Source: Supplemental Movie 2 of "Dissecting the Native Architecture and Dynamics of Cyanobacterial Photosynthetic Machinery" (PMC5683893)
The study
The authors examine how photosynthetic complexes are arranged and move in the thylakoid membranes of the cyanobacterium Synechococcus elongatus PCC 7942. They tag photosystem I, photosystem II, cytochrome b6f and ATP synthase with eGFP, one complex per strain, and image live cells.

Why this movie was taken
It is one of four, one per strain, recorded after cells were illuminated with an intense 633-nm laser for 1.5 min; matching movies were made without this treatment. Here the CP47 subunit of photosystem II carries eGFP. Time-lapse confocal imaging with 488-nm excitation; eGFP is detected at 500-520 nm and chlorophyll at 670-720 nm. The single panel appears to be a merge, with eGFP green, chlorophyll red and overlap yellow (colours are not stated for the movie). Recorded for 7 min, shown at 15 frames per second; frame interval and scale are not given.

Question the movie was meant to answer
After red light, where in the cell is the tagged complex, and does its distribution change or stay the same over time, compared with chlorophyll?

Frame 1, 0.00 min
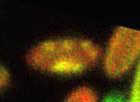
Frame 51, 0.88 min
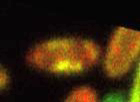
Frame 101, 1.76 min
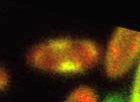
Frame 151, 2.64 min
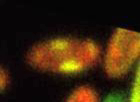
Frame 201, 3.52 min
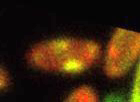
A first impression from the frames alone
The main photosystem II pool collapses onto a nearly fixed end and settles at about the site of its own shoulder. Frames: the pool begins as a bright peak plus a weaker shoulder. The end facing the polar arc hardly moves. The peak approaches the shoulder, mostly between about 1 and 3.5 min, then slows and stops close to where the shoulder was (by-eye positions). The notes describe a shift and a retreat; the fixed end and shared endpoint add that the shoulder may be an anchor or capture site. Inference: photosystem II or its membrane may be drawn to a pre-existing site, perhaps a membrane junction or repair-related domain. Alternatively, two unresolved subdomains may change weight, one fading and one gaining, so the blurred peak appears to slide with no transport. Steady drift would not stop at this place, but a cell tilt that relaxes could.

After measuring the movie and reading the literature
Two photosystem II patches merge mostly from one side
In one cyanobacterial cell filmed after strong red light, the brightest photosystem II patch appears to slide along the membrane into its dimmer neighbour within about four minutes, which is the merging of two spots that the source paper already reports and plots.

Untested first: this movie marks no molecules and has no depth, so neither transport nor an anchor can be shown. The evidence is one pool in one cell; there is no second movie of photosystem II after red light.

What is seen is real. The file holds 200 unique images. The brightest patch starts as two peaks, at 61.6 and 76.0 px. The brighter one stays put to about 0.9 min, reaches 73 px by 3.7 min and ends near 74. The trailing edge moves 12.7 px; the end facing the polar arc is steady to 2.6 min, then creeps about 3 px. The centroid shift, 66.0 to 74.3, far exceeds image-to-image scatter and survives artificial clipping. The cell's outline barely changes.

The likeliest reading is two patches merging, mainly by movement of the brighter one. Two fixed patches changing brightness do not fit, and for three minutes the loss on one side is close to the gain on the other (8.7k and 7.2k). Against this, three or four fixed sites fit fairly well, so a stepwise handover is not excluded, and a quarter of the excess signal is lost by the end. Tilt is unlikely with an optical section of about 2 micrometres, but both flank pairs shift in the same direction, so it stays open.

The capture site is not supported beyond suggestion. On the opposite flank, spots at about 50 and 65.5 px also contract mainly from the left, which repeats the one-sidedness (2 of 2 pairs), yet they fuse near 61, between their parents. The receiving end of the main pool is not truly fixed, and the endpoint falls short of the shoulder.

None of five other movies opened shows such a merger, but the untreated photosystem II cell has almost no patches to follow. The cause is therefore untested. Figure 7 shows that photosystem II diffuses more slowly after red light, with no significant change in mobile fraction, so the event cannot simply be put down to freed complexes.

The source paper already reports it: its text says two spots can merge, and Figure 8C and D label this pool as spots 6 and 5 and plot their one-sided convergence. The repair-zone idea is also in print (PMC4949578). What remains is a measured asymmetry in one cell. Verdict: correct observation, published event; capture site about 7%.

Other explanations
1) Handover among three or more fixed, unresolved subdomains, or two changing weight (about 0.1): two sites fail; three or four fit fairly well, so only the two-site form is rejected.
2) Tilt, roll or focus change (about 0.07): for, the border drifts steadily and both flank pairs shift in the same direction (centroids 66.0 -> 74.3 and 59.5 -> 61.4). Against, the optical section is about 2 micrometres, wider than the cell by established knowledge; outline is steady; the two flanks move by very different amounts; the arc does not follow (centroid x 89.0 -> 91.4 -> 89.8). No z-stack, so not excluded.
3) Stage drift or registration (under 0.02): cell edge moves the opposite way and the arc-side edge stays.
4) Uneven bleaching as main cause (about 0.02): it may explain the late 26% loss but cannot add about 7k at x>=69.
5) Membrane remodelling carrying PSII versus PSII sliding in the membrane: not separable; both lie inside the best reading.

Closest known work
PMC5683893 (source; opened passages and Figs 6, 7, 8) is nearest: same cell, same event, same conclusion of merging. Left over: only the numbers for asymmetry and timing, in one cell.
PMC4949578 (opened passages): possible FtsH2 repair zones in Synechocystis; suggests red-light zones in Synechococcus may be equivalent, so the repair-site idea is in print. No moving PSII patch in those passages.
PMC12575082 (opened passages): CurT in this species concentrates at poles and division sites; no PSII patch movement in those passages.
PMC8393233 (opened passages): microdomain changes in Synechocystis in high light; no merging in those passages.
PMC1356551 (Sarcina et al. 2006): attempted, not available; known only through the papers that cite it, which report mobilised chlorophyll fluorescence gathering in zones.

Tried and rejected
Rejected: two fixed sites and start/end mixture; drift and cell size change; clipping as the source of motion; a single Gaussian early (rms 14-16). Not rejected: three or four fixed sites (rms 4.7, 3.5). Weak controls: outline kymographs gave normalised change 0.45 here against 0.04-0.12 elsewhere, but in mmc2 and mmc5 the outline took in several touching cells. Flank shift fits of 3.25-3.5 px in the PSII control come from nearly flat profiles (change 0.03-0.05 against 0.60 in the pool) and are not reliable; with no patch there, that control shows absence of patches rather than stillness of patches. In the ATPase movie patch brightness switches, with no comparable slide.

